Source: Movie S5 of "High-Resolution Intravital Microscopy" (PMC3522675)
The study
The authors develop a two-photon laser-scanning method, multi-beam striped-illumination (MB-SI-TPLSM), and compare it with standard two-photon microscopy in mouse tissues. They also use it to film immune cells in the lymph nodes of live mice.

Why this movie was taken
It is a close-up (zoom-in of Movie S3) from time-lapse imaging of a germinal center in the popliteal lymph node of a live mouse, 9 days after immunization with NP-CGG. Green: transferred B1–8+/+ Jκ−/− EGFP+/+ B cells. Purple: follicular dendritic cells (FDCs) stained in situ with an anti-CD21/CD35 Fab fragment coupled to ATTO590; it labels complement receptors known to bind immune complexes on the FDC surface. One panel, a 3D view in perspective with a white grid and axis arrows. Excitation 860 nm; one 3D stack every 60 s, 11 frames, printed clock 0 to 10 min. Grid unit 4.48 µm; the caption gives a volume of 22×25×12 µm³, but the grid appears to span more than this, so the scale is somewhat unsure.

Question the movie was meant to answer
How do the B cell and the CD21/CD35 label on FDCs behave relative to each other over time?

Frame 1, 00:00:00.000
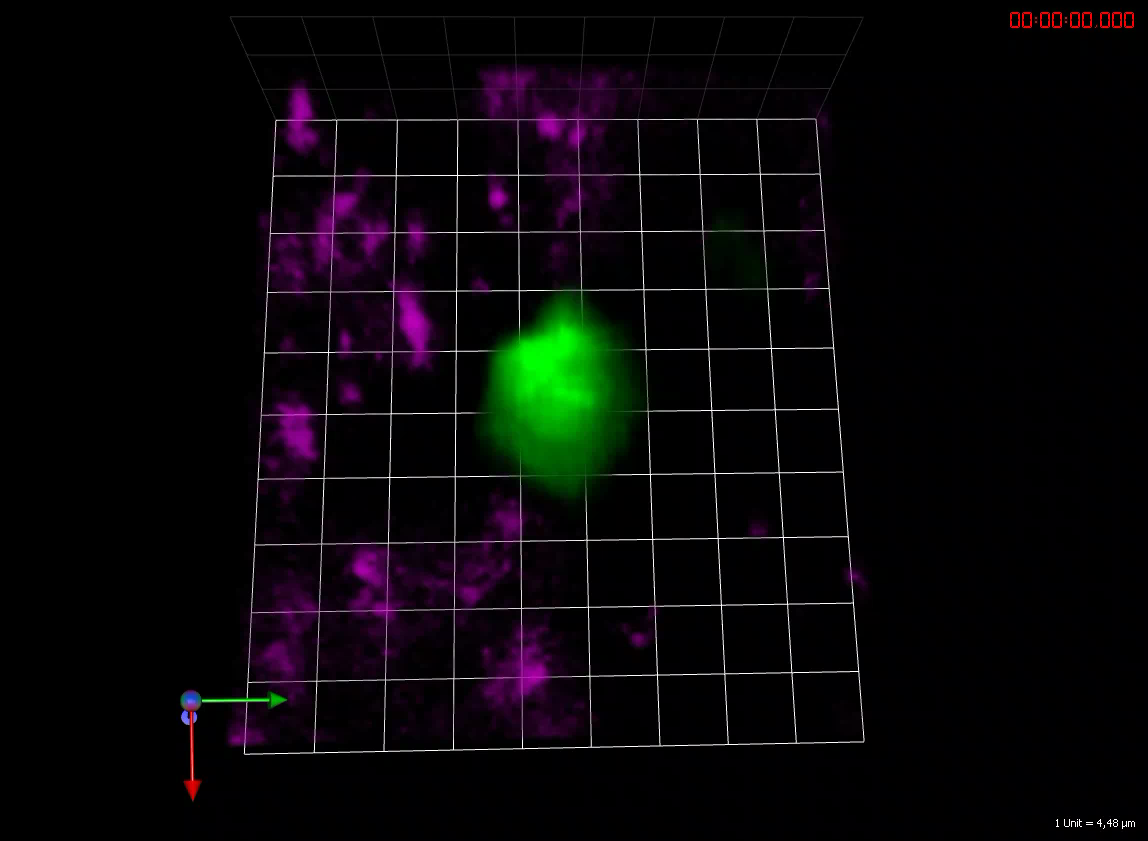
This is a germinal center in a live mouse, where an NP-specific B cell moves through a network of follicular dendritic cells (FDCs). B1–8 heavy-chain B cells lacking Jκ must use lambda light chains, a pairing that favors binding to NP, the hapten in the immunogen. From other work, FDCs hold immune complexes on their long processes through CD21/CD35 and Fc receptors. Germinal center B cells crawl over these processes, pull antigen off through their B-cell receptors, and present it to T follicular helper cells, which helps select the better binders. The movie asks whether the B cell meets CD21/CD35-rich sites and whether the label moves with it; the label marks receptors, so it only indirectly indicates antigen.

At the start, one EGFP+ B cell, roughly 10 by 14 µm by the grid, is slightly elongated with a tapered end, a shape compatible with a motile cell but not proof of migration. Its cytosolic EGFP is brightest toward the tapered side, probably where the cell is thickest. The FDC label is patchy, as expected if receptors cluster along thin processes. The nearest deposits lie just beyond the cell's ends and to one side, with no clear contact and no label visible on the cell, though depth is hard to judge in this projection. A second, much dimmer EGFP+ object, perhaps another B cell, lies nearby.

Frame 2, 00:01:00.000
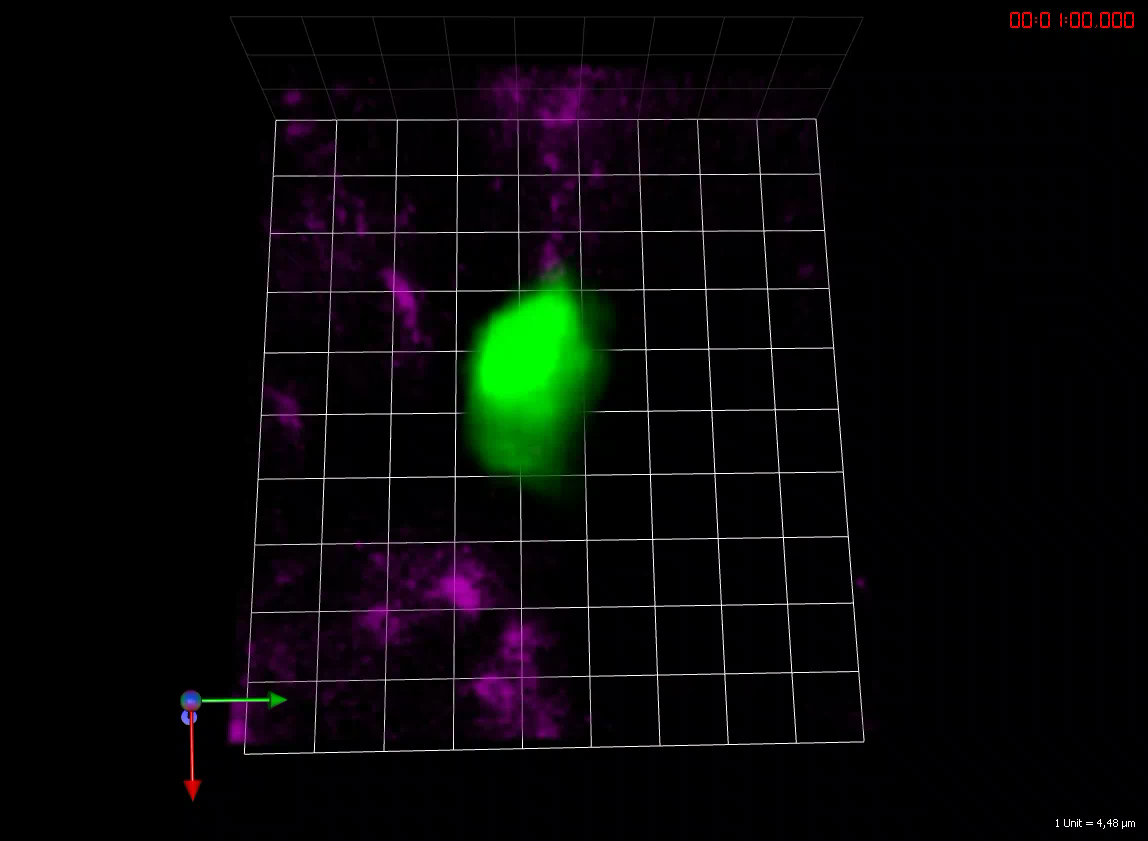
The B cell's tapered end now meets a beaded strand of CD21/CD35 label, probably an FDC process, and the two signals overlap slightly at the tip. This is the first candidate B cell–FDC contact, though overlap in this projection does not prove membranes touch or antigen is being taken up.

Little of this looks like crawling. The tip advanced about 1–2 µm, but the FDC deposits beside the cell shifted a similar distance the same way, so much of it is probably tissue motion. The cell body narrowed slightly while its opposite end stayed nearly in place, suggesting modest remodeling, presumably by actomyosin.

EGFP is now saturated over the tapered half, more likely from changed shape or depth than new protein within a minute. Many FDC patches dimmed and the faint second EGFP+ object vanished; a depth shift could explain both, so the strand's brightening need not mean receptors gathered there. No label has clearly transferred to the cell.

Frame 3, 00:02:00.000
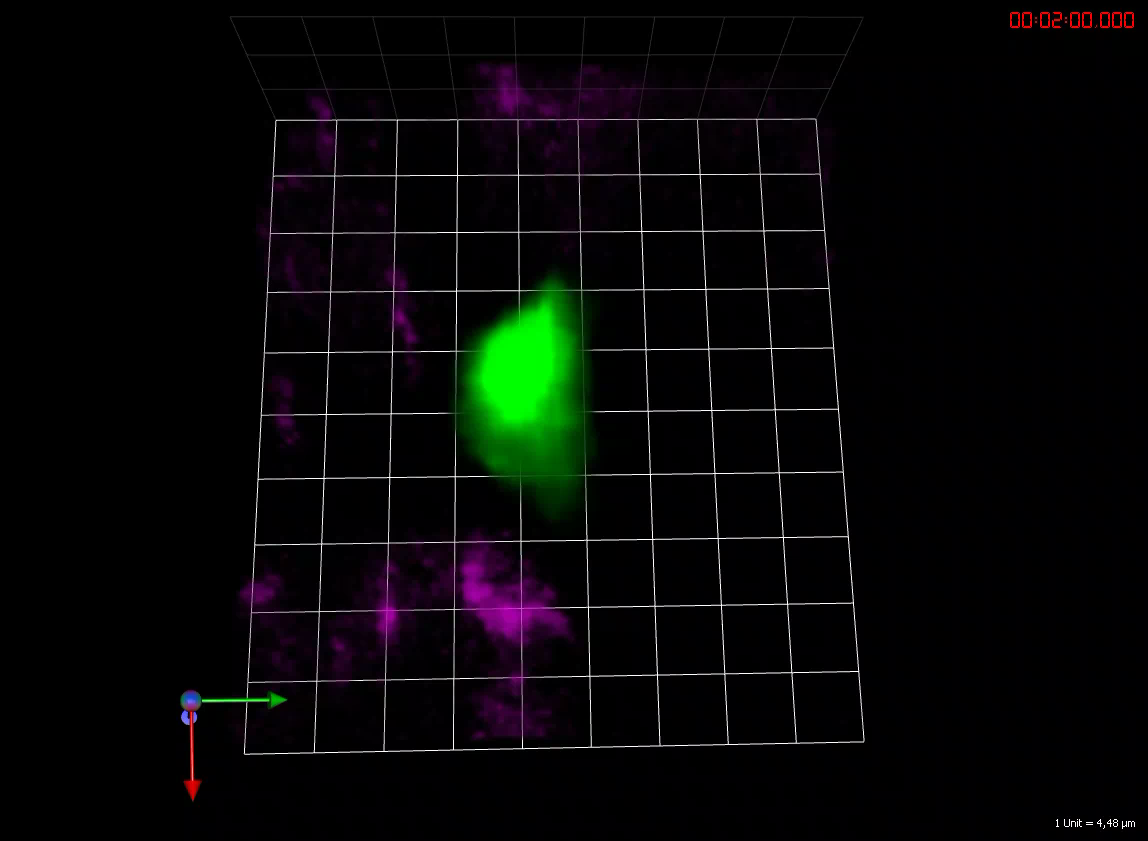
The B cell is reshaping while staying largely in place. The end facing the larger FDC deposits has drawn out into a dim point, extending about 1–2 µm, while the opposite tip has thinned and held its position and the bulge on its flank has gone. The cell now tapers at both ends, as expected of a cell probing its surroundings through actin-driven protrusion, though one interval cannot show which end leads. The brightest EGFP region moved about 1 µm toward the newly extended end, probably as cell volume redistributed; nearby label shifted slightly the same way, so drift may contribute.

The beaded CD21/CD35 strand at the other tip has almost disappeared, so the candidate contact did not persist visibly. The process may have moved out of the displayed depth; uptake is not supported, since no label appears on the cell. The deposits ahead of the extended end now form a brighter, more continuous patch, but a gap of about 2 µm remains.

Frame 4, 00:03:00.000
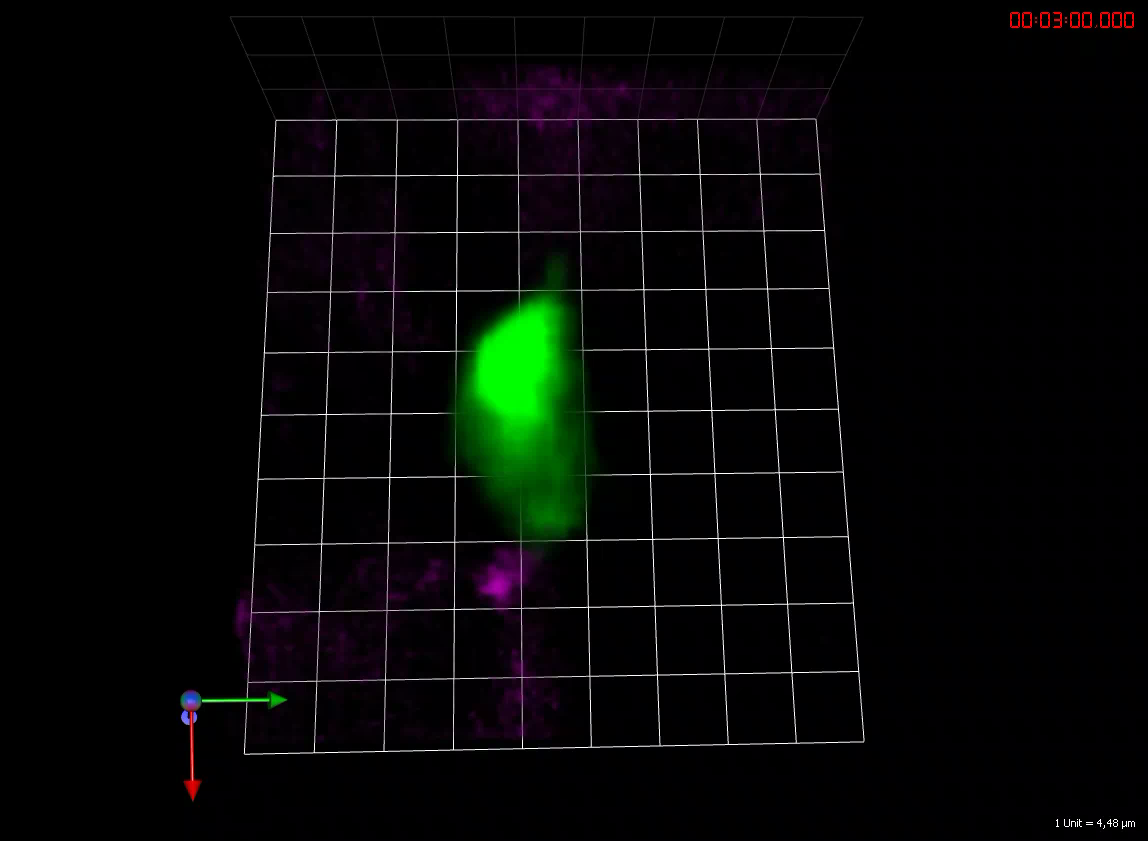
The B cell is stretching along its long axis, and its end facing the FDC deposits has come up to them. That end advanced about 2 µm and changed from a dim point to a blunter, brighter lobe, as if cytoplasm had flowed into a protrusion, probably driven by actin. At the opposite end, a thin, dim process now reaches 1–2 µm further out from a rounded shoulder. Because the two ends moved apart, drift alone cannot explain the change. The thin process could be a trailing tether or a second probe; the brightest part of the cell has barely moved, so this is not yet clear migration.

The roughly 2 µm gap has nearly closed, making this a second candidate contact. The CD21/CD35 patch shrank to a compact spot beside the lobe, while the strands along the cell's flank faded too. That broader loss suggests a depth shift rather than removal by the B cell, and no label is evident on the cell.

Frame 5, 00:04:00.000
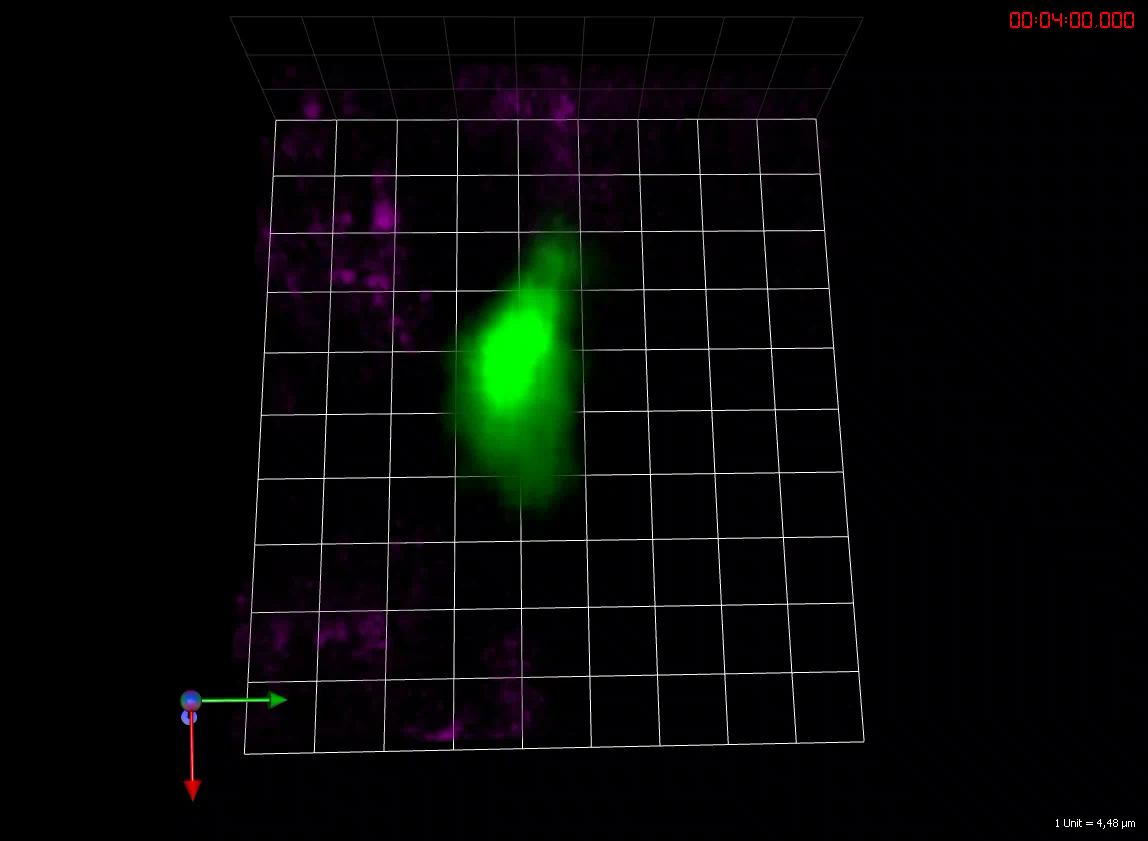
The B cell has reversed its extension: it is withdrawing from the FDC deposit it had reached and pushing out its opposite end. The thin process seen a minute ago has widened into a blunt lobe about 3 µm across and advanced roughly 2–3 µm, while the other end pulled back about 2 µm. That growth favors a second probe over the trailing tether I considered. Probably actin drives the new lobe while myosin contraction squeezes cytoplasm into it, consistent with the saturated EGFP region narrowing and a brighter neck now leading into the lobe. The brightest region has barely shifted, so the cell is still probing more than travelling.

The second candidate contact did not last visibly. Its compact CD21/CD35 spot is gone, yet no label appears on the retracting end, so capture is unsupported. Beaded FDC label off the cell's flank brightened at the same time, still several micrometers away, which suggests that changing depth or process movement explains both.

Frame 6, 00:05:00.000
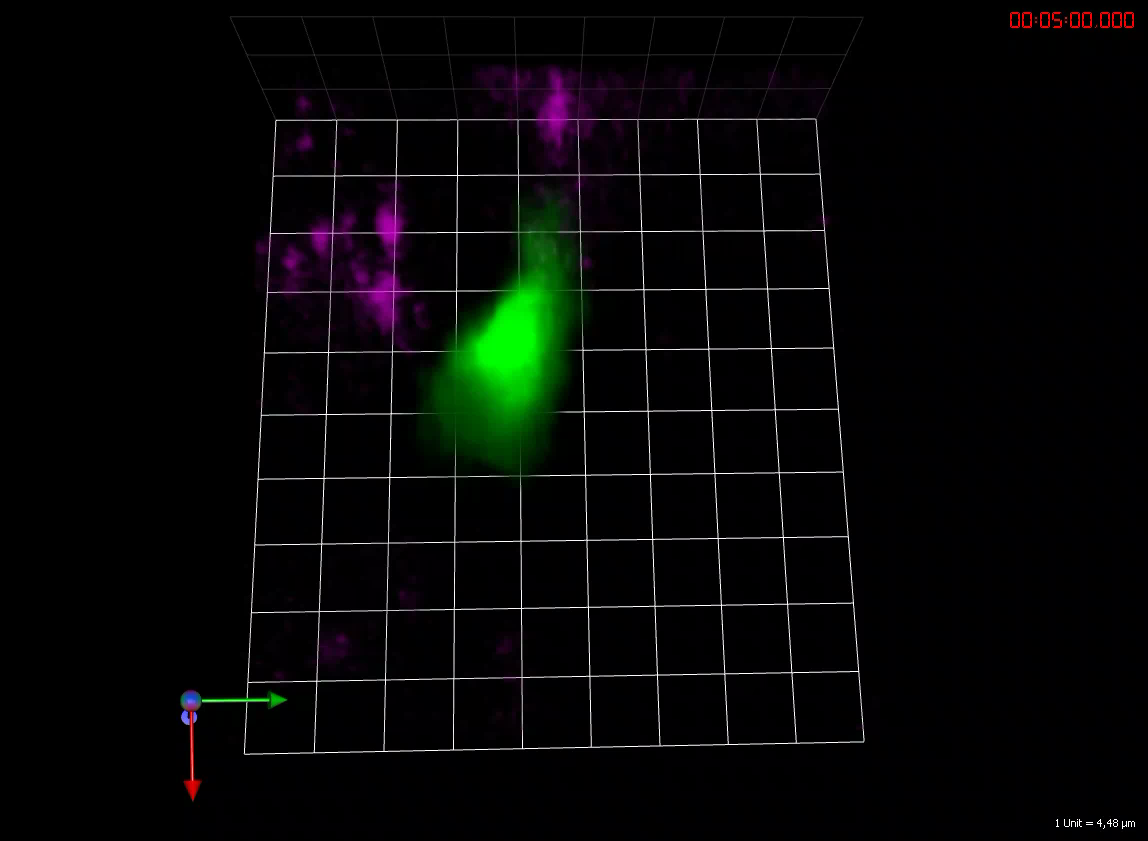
The B cell has begun to shift its body, not just probe. The new lobe lengthened by another 2–3 µm, the opposite end withdrew by about 2 µm, and the brightest EGFP region followed the lobe by 1–2 µm. The nearby FDC deposits moved less than 1 µm the other way, so drift alone does not explain it. This fits actin pushing the front while myosin draws in the rear, at a pace below the roughly 5 µm/min often reported for germinal center B cells. The withdrawing end has also spread sideways, so a second protrusion there is possible.

That bulge now comes within about 2 µm of the FDC strand on the flank, where CD21/CD35 patches have brightened. Another deposit has brightened ahead of the lobe, while those behind the cell faded; uneven depth changes could explain this. A faint pale speckling in the lobe is the first hint of overlapping label, but it may be FDC process above or below, so uptake remains unproven.

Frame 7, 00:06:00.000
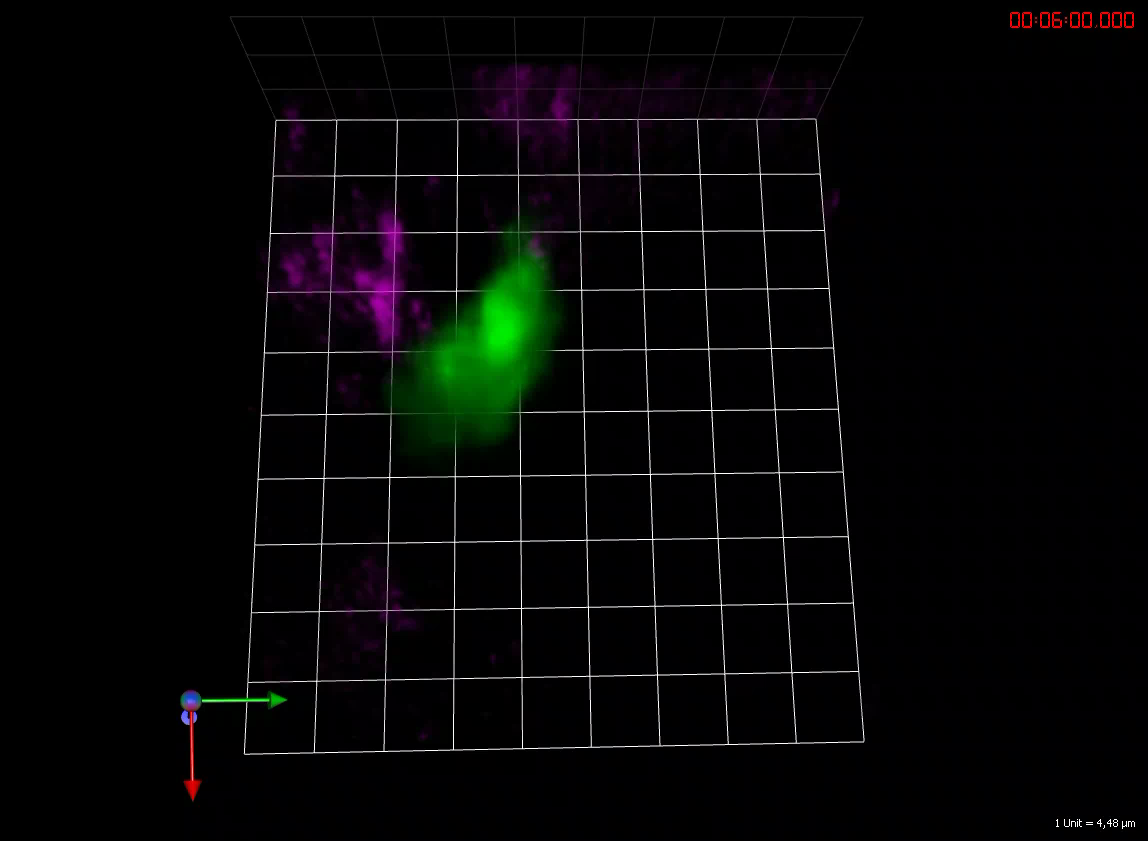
The B cell is spreading sideways toward the FDC network rather than continuing along its lobe. The bulge at its rear has grown about 2 µm toward the flank strand, which barely moved, so drift does not explain it. This supports the second protrusion suggested a minute ago, while the lobe's dim tip pulled back about 2 µm. A smaller bright spot appeared in the bulge, as if some cytoplasm had moved there. The saturated region also disappeared, but redistribution can account for little of that: the cell's total EGFP signal fell by more than a quarter, and the bulge gained only about a quarter of what the body lost. Part of the cell has probably left the imaged depth. The cell now looks bent, perhaps because actin-driven fronts compete.

The gap to the CD21/CD35 strand has nearly closed, giving a third candidate contact, helped by label extending along the strand's near end. At the lobe, the faint speckling is gone and one small pale spot sits at the tip's edge, bordering diffuse label that continues outside the cell. That favors an FDC process over or under the tip, though label on the cell is not excluded; whether it follows the cell will help decide.

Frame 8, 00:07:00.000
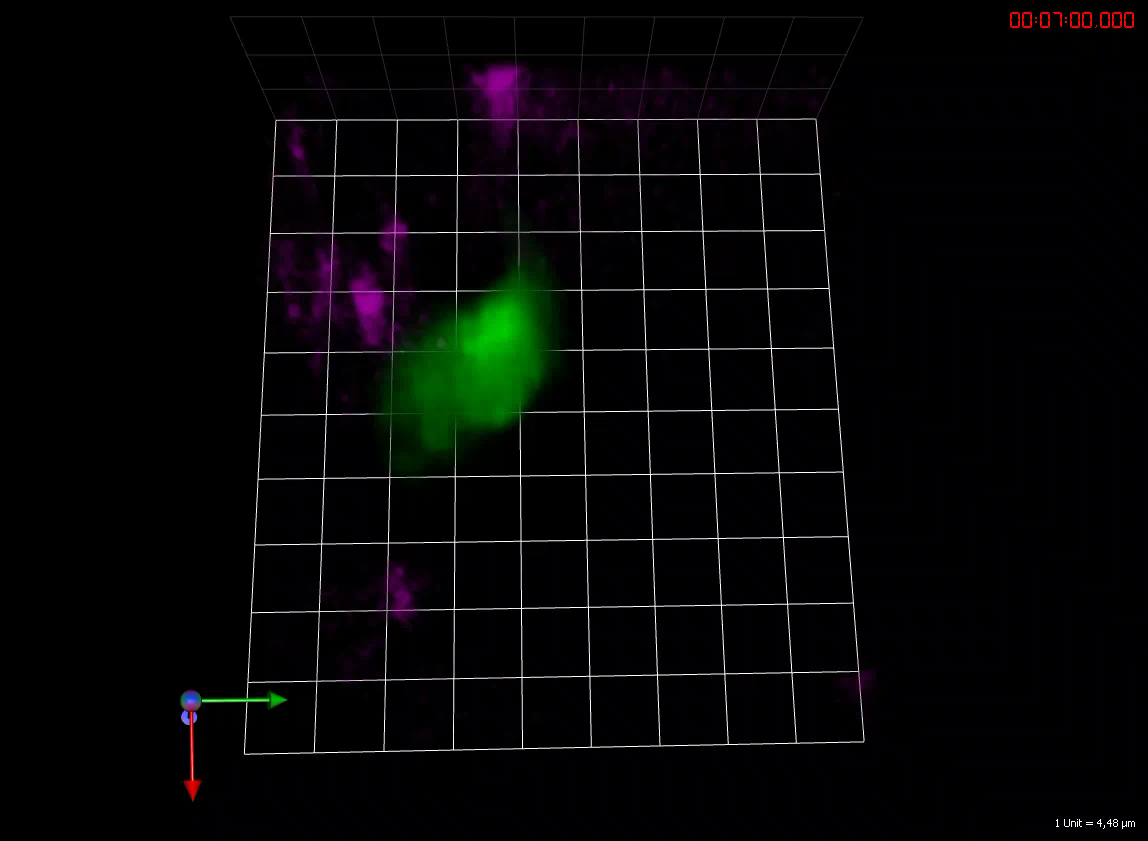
The B cell is giving up its lobe and gathering its volume into a broader body beside the FDC network. The lobe's tip withdrew another 2 µm or so, leaving a faint wisp, while the hollow between lobe and bulge filled in. The saturated EGFP dimmed and spread toward the bulge, as expected if cytoplasm flowed back, probably driven by myosin contraction. This strengthens the idea of competing fronts and weakens the earlier hint of sustained travel. The bulge edged about 1 µm outward, and its lower margin split into two small lobes, perhaps new probes.

The third candidate contact did not tighten: the CD21/CD35 strand broke into compact patches, its nearest bright patch still 1–2 µm from the bulge. The pale spot at the lobe tip did not follow that tip inward. Another appeared on the flank facing the FDC, roughly 10 µm away, so it is unlikely to be the same spot. The cell's spread edge may have overlapped a small FDC speck there; capture is possible but unproven.

